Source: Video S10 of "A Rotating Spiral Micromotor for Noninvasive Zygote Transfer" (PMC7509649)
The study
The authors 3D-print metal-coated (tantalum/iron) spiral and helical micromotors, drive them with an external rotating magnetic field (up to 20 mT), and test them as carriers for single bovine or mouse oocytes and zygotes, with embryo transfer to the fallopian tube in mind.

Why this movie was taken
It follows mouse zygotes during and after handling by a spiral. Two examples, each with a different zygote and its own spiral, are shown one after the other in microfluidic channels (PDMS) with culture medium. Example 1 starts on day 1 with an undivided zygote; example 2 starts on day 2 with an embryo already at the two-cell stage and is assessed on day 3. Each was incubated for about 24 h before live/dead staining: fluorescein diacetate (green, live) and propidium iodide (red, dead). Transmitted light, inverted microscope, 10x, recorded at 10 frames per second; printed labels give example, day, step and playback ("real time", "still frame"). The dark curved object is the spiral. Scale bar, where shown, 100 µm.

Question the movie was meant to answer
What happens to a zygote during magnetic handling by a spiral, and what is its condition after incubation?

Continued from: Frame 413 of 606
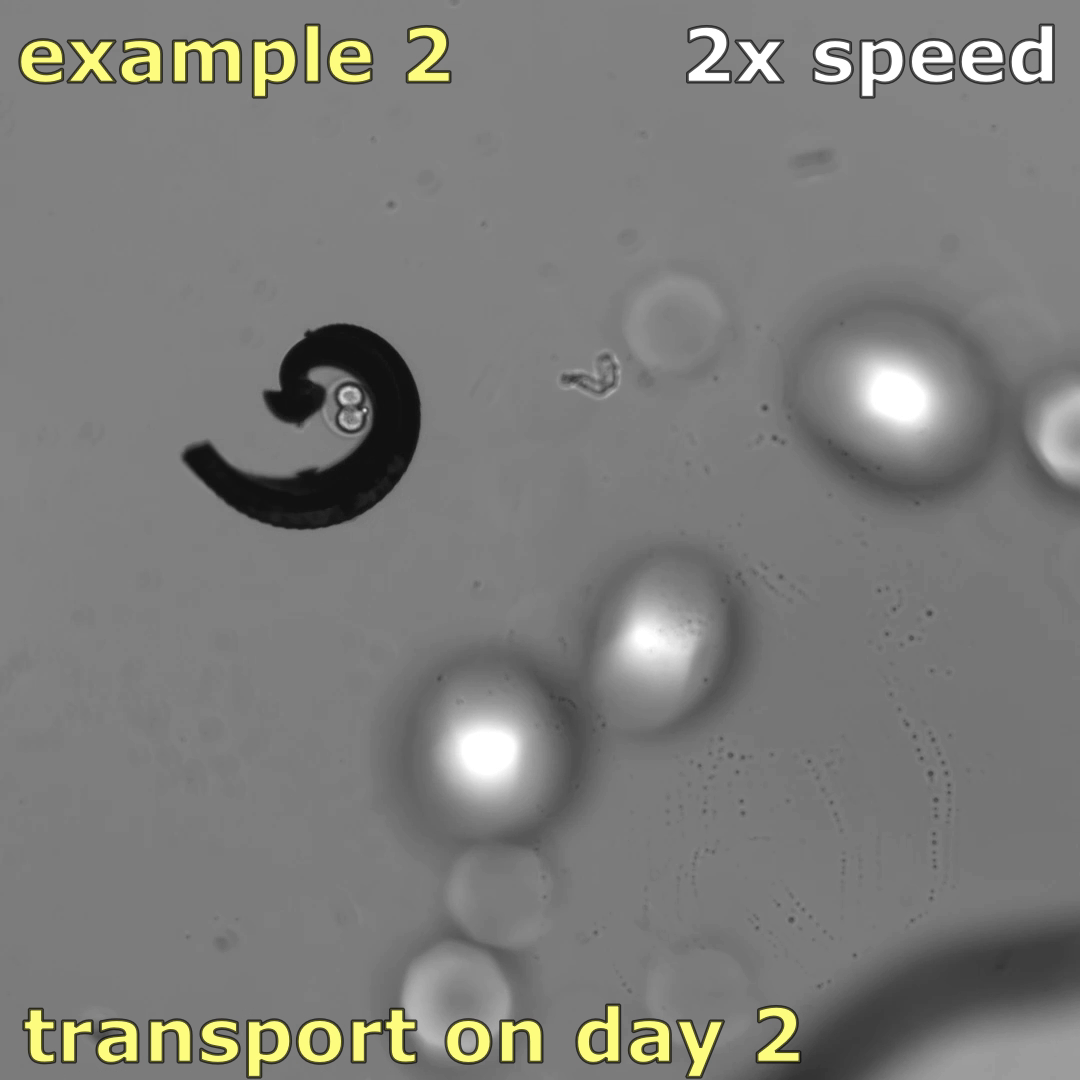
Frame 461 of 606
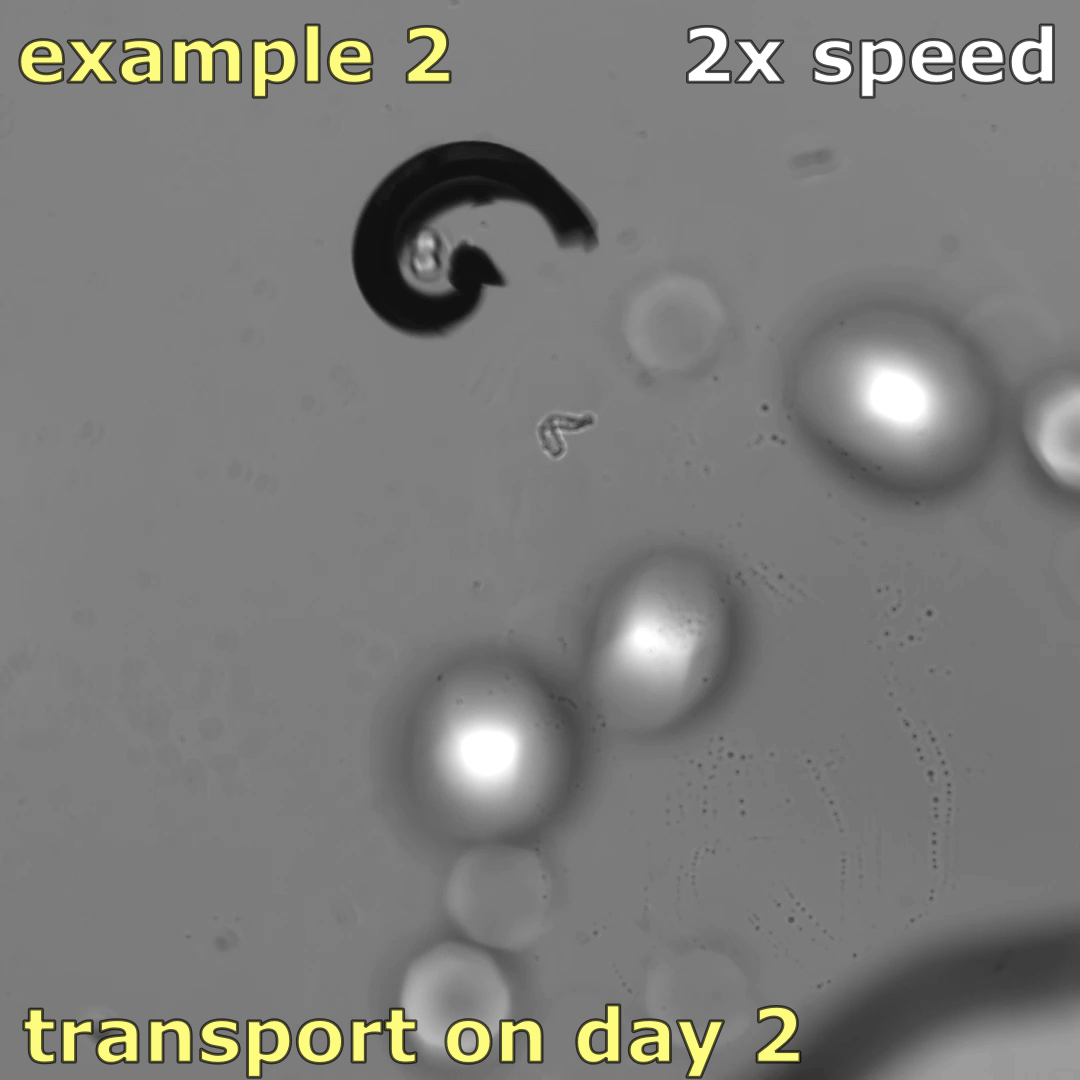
The two-cell embryo is riding almost as part of its carrier. Whichever way the coil points, the embryo keeps its place between the inner tip and the wall. The line joining its blastomeres also stays roughly parallel to that wall, so the embryo turns with the coil and hardly rolls inside it. This supports pocket holding for flat turning, though not for the earlier steep tumbling.

A loose fragment outside drifts and swings round as the spiral passes, showing that the carrier stirs the surrounding medium. The embryo moves with its wall instead, so it probably meets little shear, even when slow travel gives way to a final move of about four embryo diameters.

The blastomeres remain paired and similar in size, without evident swelling or fragmentation, and the zona stays round where it is visible. Their blurred edges at the end fit a focus shift, since the spiral's rim blurs too. The presumed polar body is no longer distinct. No further cleavage occurs, and viability remains untested.

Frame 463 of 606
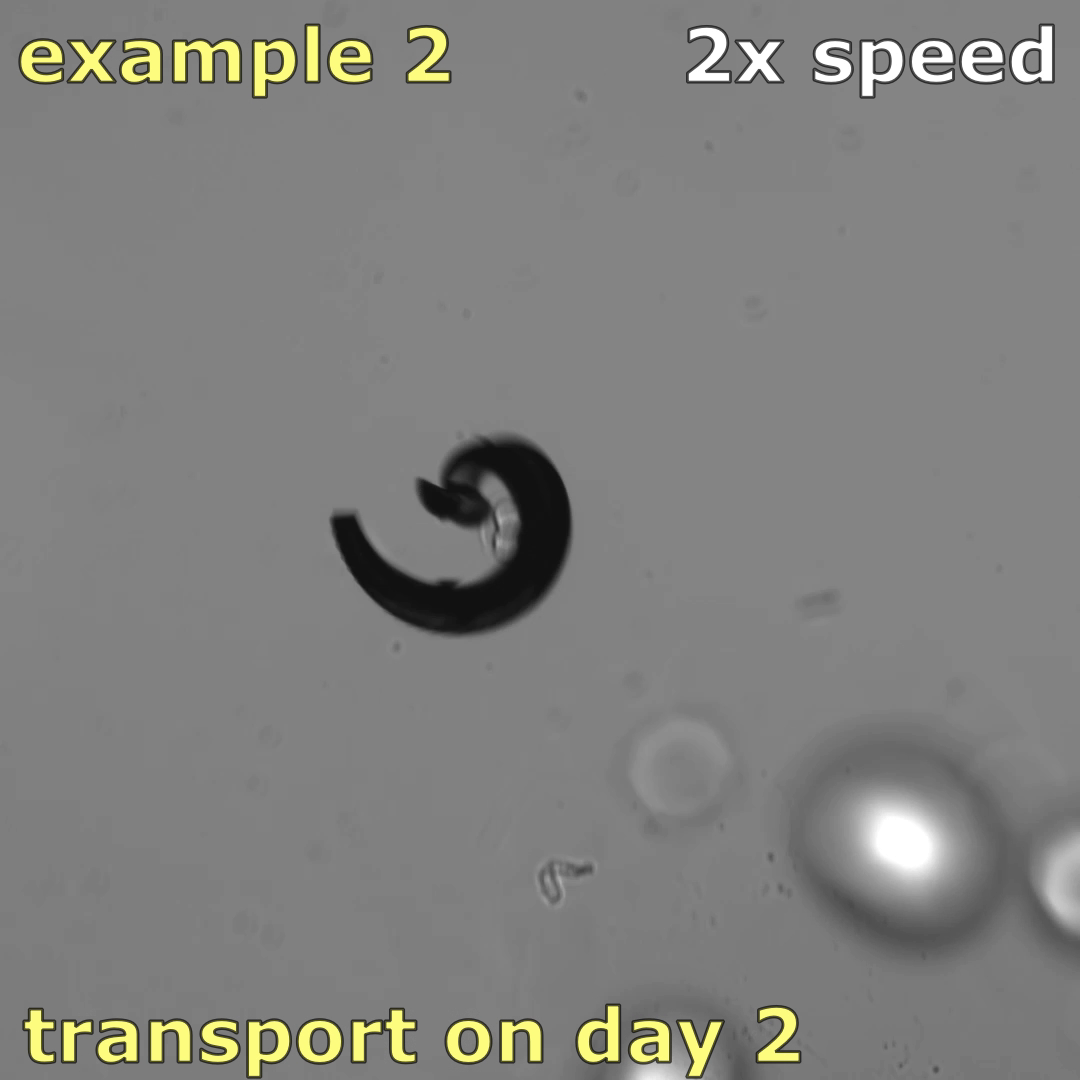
The embryo is still aboard and has been carried about three and a half of its own diameters relative to the settled debris, while the coil points roughly the opposite way. The whole field jumps with the viewing position, so the route and its duration are not shown. The loose fragment keeps its place among its neighbours, so the carrier, and not a background current, probably accounts for the move.

The embryo remains between the inner tip and the inner face of the turn, with the line joining its blastomeres still roughly along the wall. This fits pocket holding through another change of heading. It now looks narrower, but the coil is tilted and its wall covers one side, so this is probably partial hiding; compression cannot be excluded until the embryo is fully in view.

A curved zona edge is visible on the lumen side, and the blastomeres' cleft shows as a dark line. The paler patch beyond them is probably open lumen, not a third cell. No rupture is evident, but viability remains untested.

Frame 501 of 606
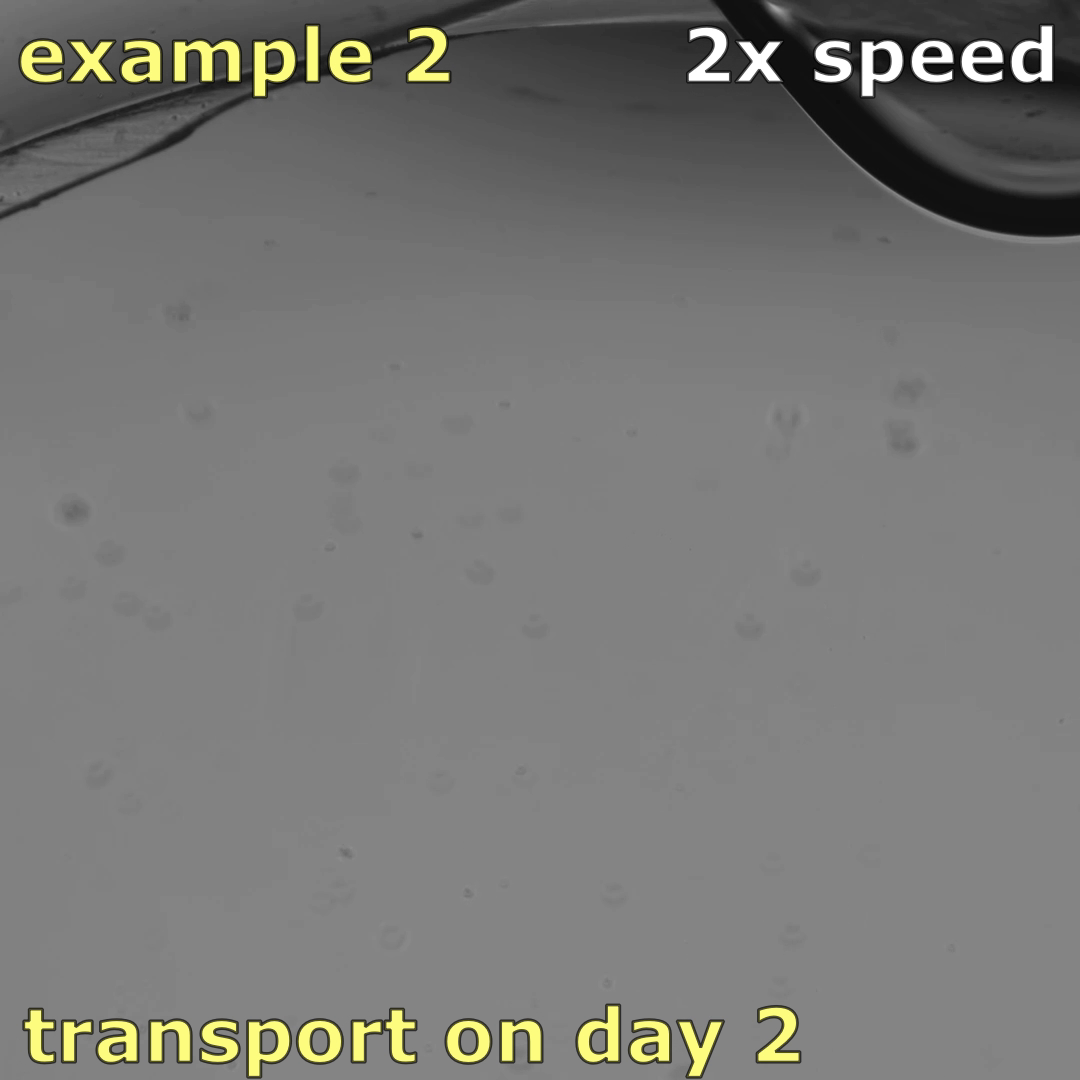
The two-cell embryo is carried through a fast stretch and is seen twice on the way. At the start two round blastomeres of similar size lie along the wall inside a curved zona edge, so the narrow look a moment earlier was partial hiding, not lasting compression. The spiral then rises steeply onto its side and, after a jump in the field, runs along the channel wall. There it opens briefly, and two bright spots side by side show in the pocket beside the inner tip, light focused by the paired blastomeres. The embryo has thus stayed in through the steep tipping and the approach to the wall.

After that the coil hides it again. The spiral turns away beside a large curved edge, probably a bubble or droplet, and leaves view. Pale patches in the inner curl could be zona or just open lumen. No embryo is left free along the continuously seen path, so it is probably still aboard when the carrier goes, while the settled debris stays put.

Enclosure probably screens the embryo from the faster outside flow and from contact with the wall or a bubble surface. No rupture is evident in the two views, but viability remains untested.

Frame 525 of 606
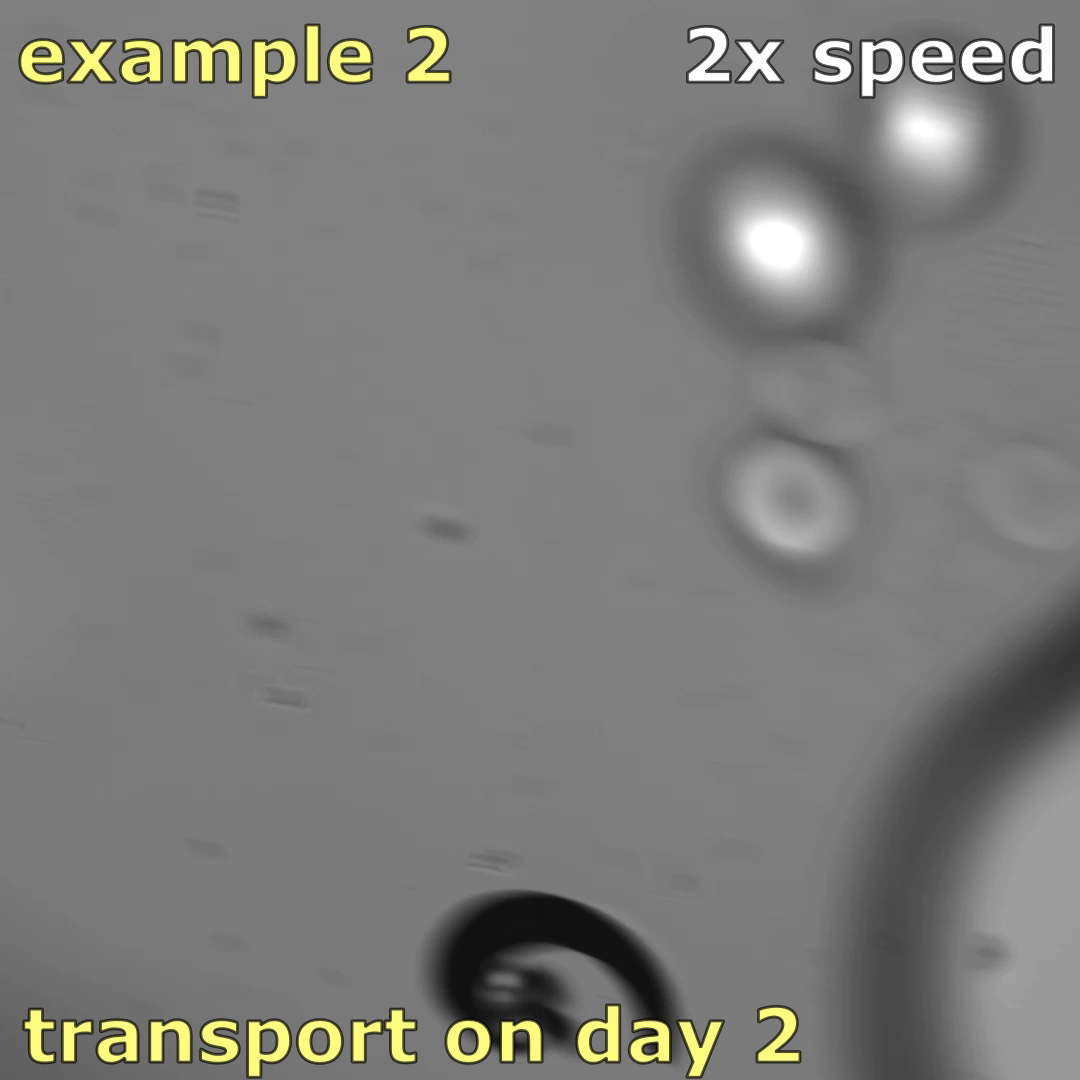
The two-cell embryo is probably still in its pocket as its carrier turns steeply past round droplets and a large curved edge. When the coil opens late in the interval, two bright patches appear in the inner curl beside the inner tip, and at the end two short bright bars lie there side by side. Settled debris is streaked at that moment because the viewing position is moving, so the bars are probably two smeared spots of light. Their pairing and place match the pair of focused spots seen near the channel wall, one from each blastomere, which makes the embryo a better explanation than light on the coil wall. No zona can be resolved.

A pale round patch in the open mouth midway is better explained by a stationary droplet behind it. No embryo with zona and paired blastomeres is left free in the fields seen, though jumps in view leave gaps.

The carrier crosses a droplet and the curved edge in projection without visibly shifting either, so they probably lie at another height. This lowers my concern about contact with a bubble surface. The embryo probably meets mainly tumbling and coil contact, but its integrity and viability remain unshown.

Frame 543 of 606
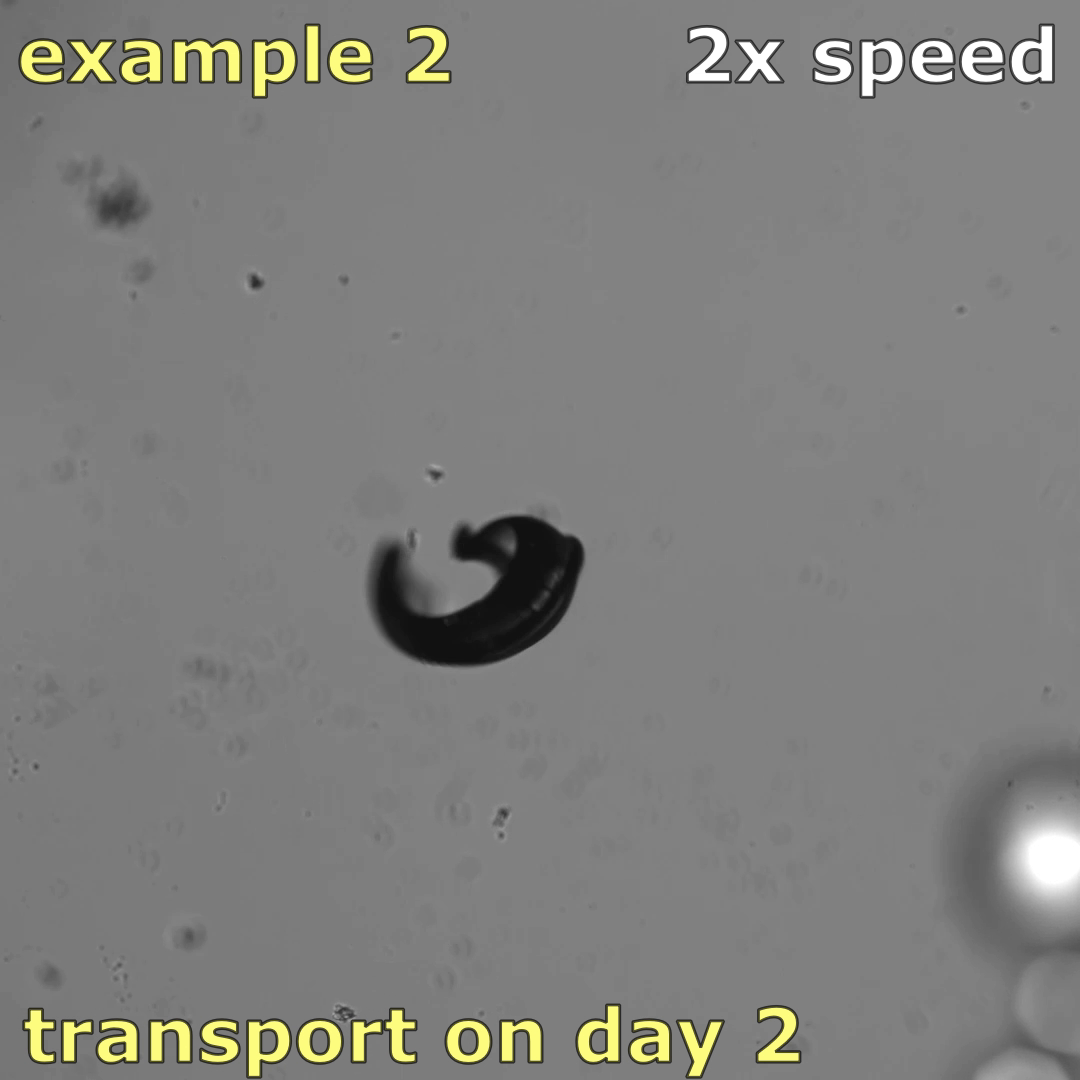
The two-cell embryo is probably still held, but it stays out of sight for most of this stretch. The coil tips repeatedly, and the broad lumen looks clear each time it opens, which is what the pocket position predicts: an embryo in the inner curl would lie behind the wall in these postures. At mid-interval the curl does come into view and shows a single bright spot beside the inner tip. One blastomere focusing the light could give this, as the paired spots did before, but alone it cannot identify an embryo.

No embryo is seen leaving or lying free, and the smooth round bodies stay with the surroundings as droplets would, but the moving view leaves gaps. The failure to see zona or paired blastomeres here is therefore weak evidence for loss.

The spiral repeats similar steep postures while advancing past settled debris and away from the droplets. Its passenger would therefore be tipped repeatedly, with gravity and stirred fluid pulling it in changing directions and the zona taking any wall contacts. Blastomere integrity and viability remain unshown.

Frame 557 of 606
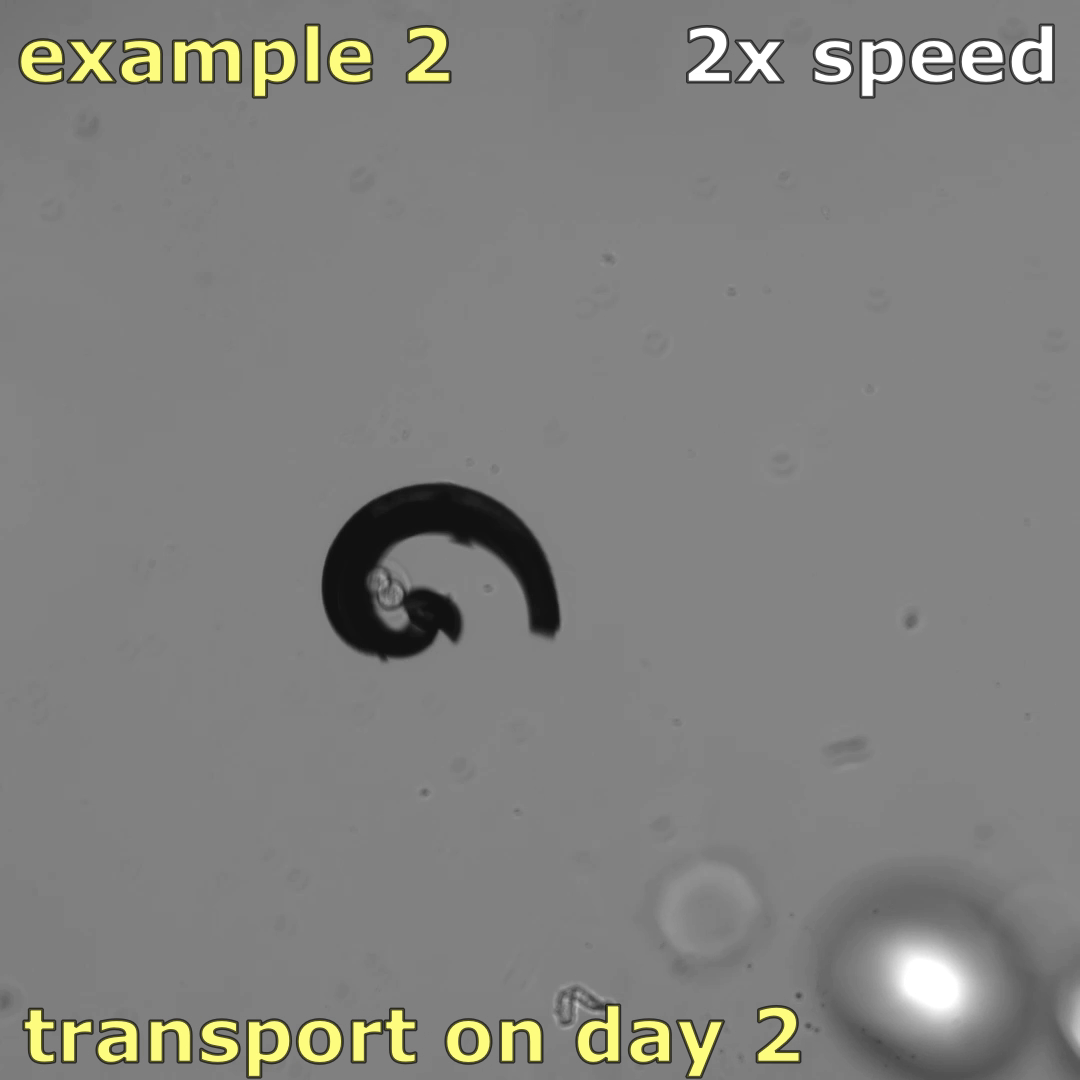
The two-cell embryo is still aboard. It appears beside the inner tip as two bright spots within a zona-like halo, disappears from view when the coil tips steeply, then reappears in the same pocket after travelling a little over two spiral diameters. This confirms that the inner curl hides it in steep postures, and that the paired spots seen earlier were probably its blastomeres.

Two blastomeres of similar size now show smooth, round outlines inside a curved zona edge, with perivitelline space on the lumen side. Intact outlines argue against lysis or lasting compression after the whole run of tumbling. The coil wall still covers part of the zona, and the bright spots seen first are probably light focused by the cells.

After a pause and a jump in view, the coil has changed heading but barely moved relative to debris. The pair again lies roughly along the wall, so the embryo has turned with its carrier. No further cleavage is visible, and viability awaits day 3.

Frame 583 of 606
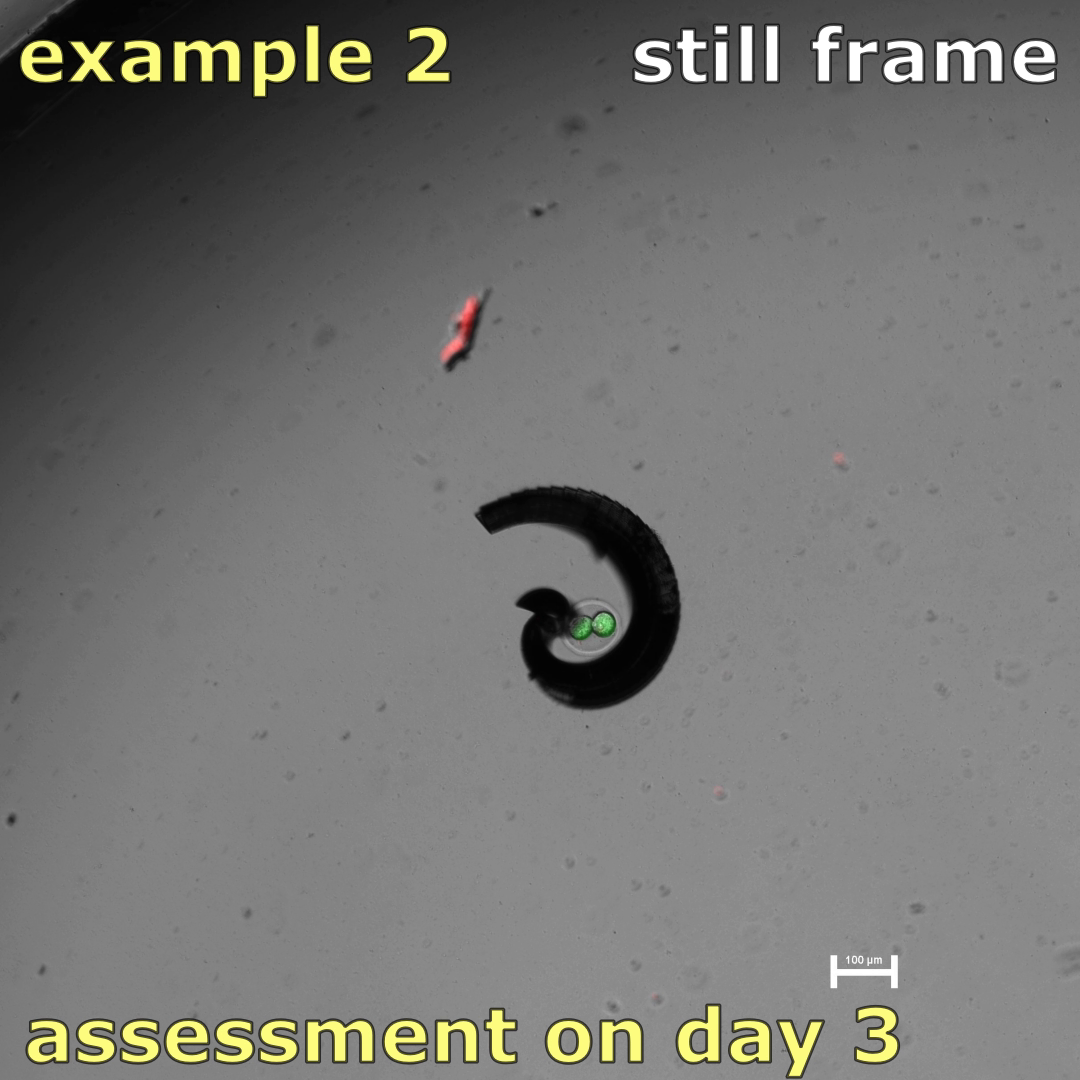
Both visible blastomeres are alive by the stain criterion on day 3, still in the pocket. Fluorescein fills them, showing active esterases behind intact membranes, and neither shows a nucleus filled with propidium iodide. A faint propidium iodide dot overlaps the outer cell and is probably a dead polar body or debris. An elongated fragment elsewhere stains strongly, so the dead-cell signal is detectable. The inner cell's weaker side lies by the coil and is probably shaded.

The cells have changed size: at the end of transport they were about 45 µm across, as before capture, and now they are 36–38 µm, roughly half the volume, in a zona still about 81 µm wide. Handling itself did not shrink them, so this arose during incubation or staining. They may have lost water, for instance in medium concentrated by evaporation. Alternatively, 37 µm is the size expected after one more cleavage, so a four-cell embryo with two cells hidden behind these is possible, though no third outline shows.

If only two cells exist, the embryo is late. Raised osmolarity can stop early mouse embryos at two cells (PMC10604916), and blocked embryos stay viable for days (PMC10817635). No unhandled control is shown.

In the last transport turns, the line joining the blastomeres swings from along the wall to pointing at it, so the embryo does roll somewhat in its pocket.

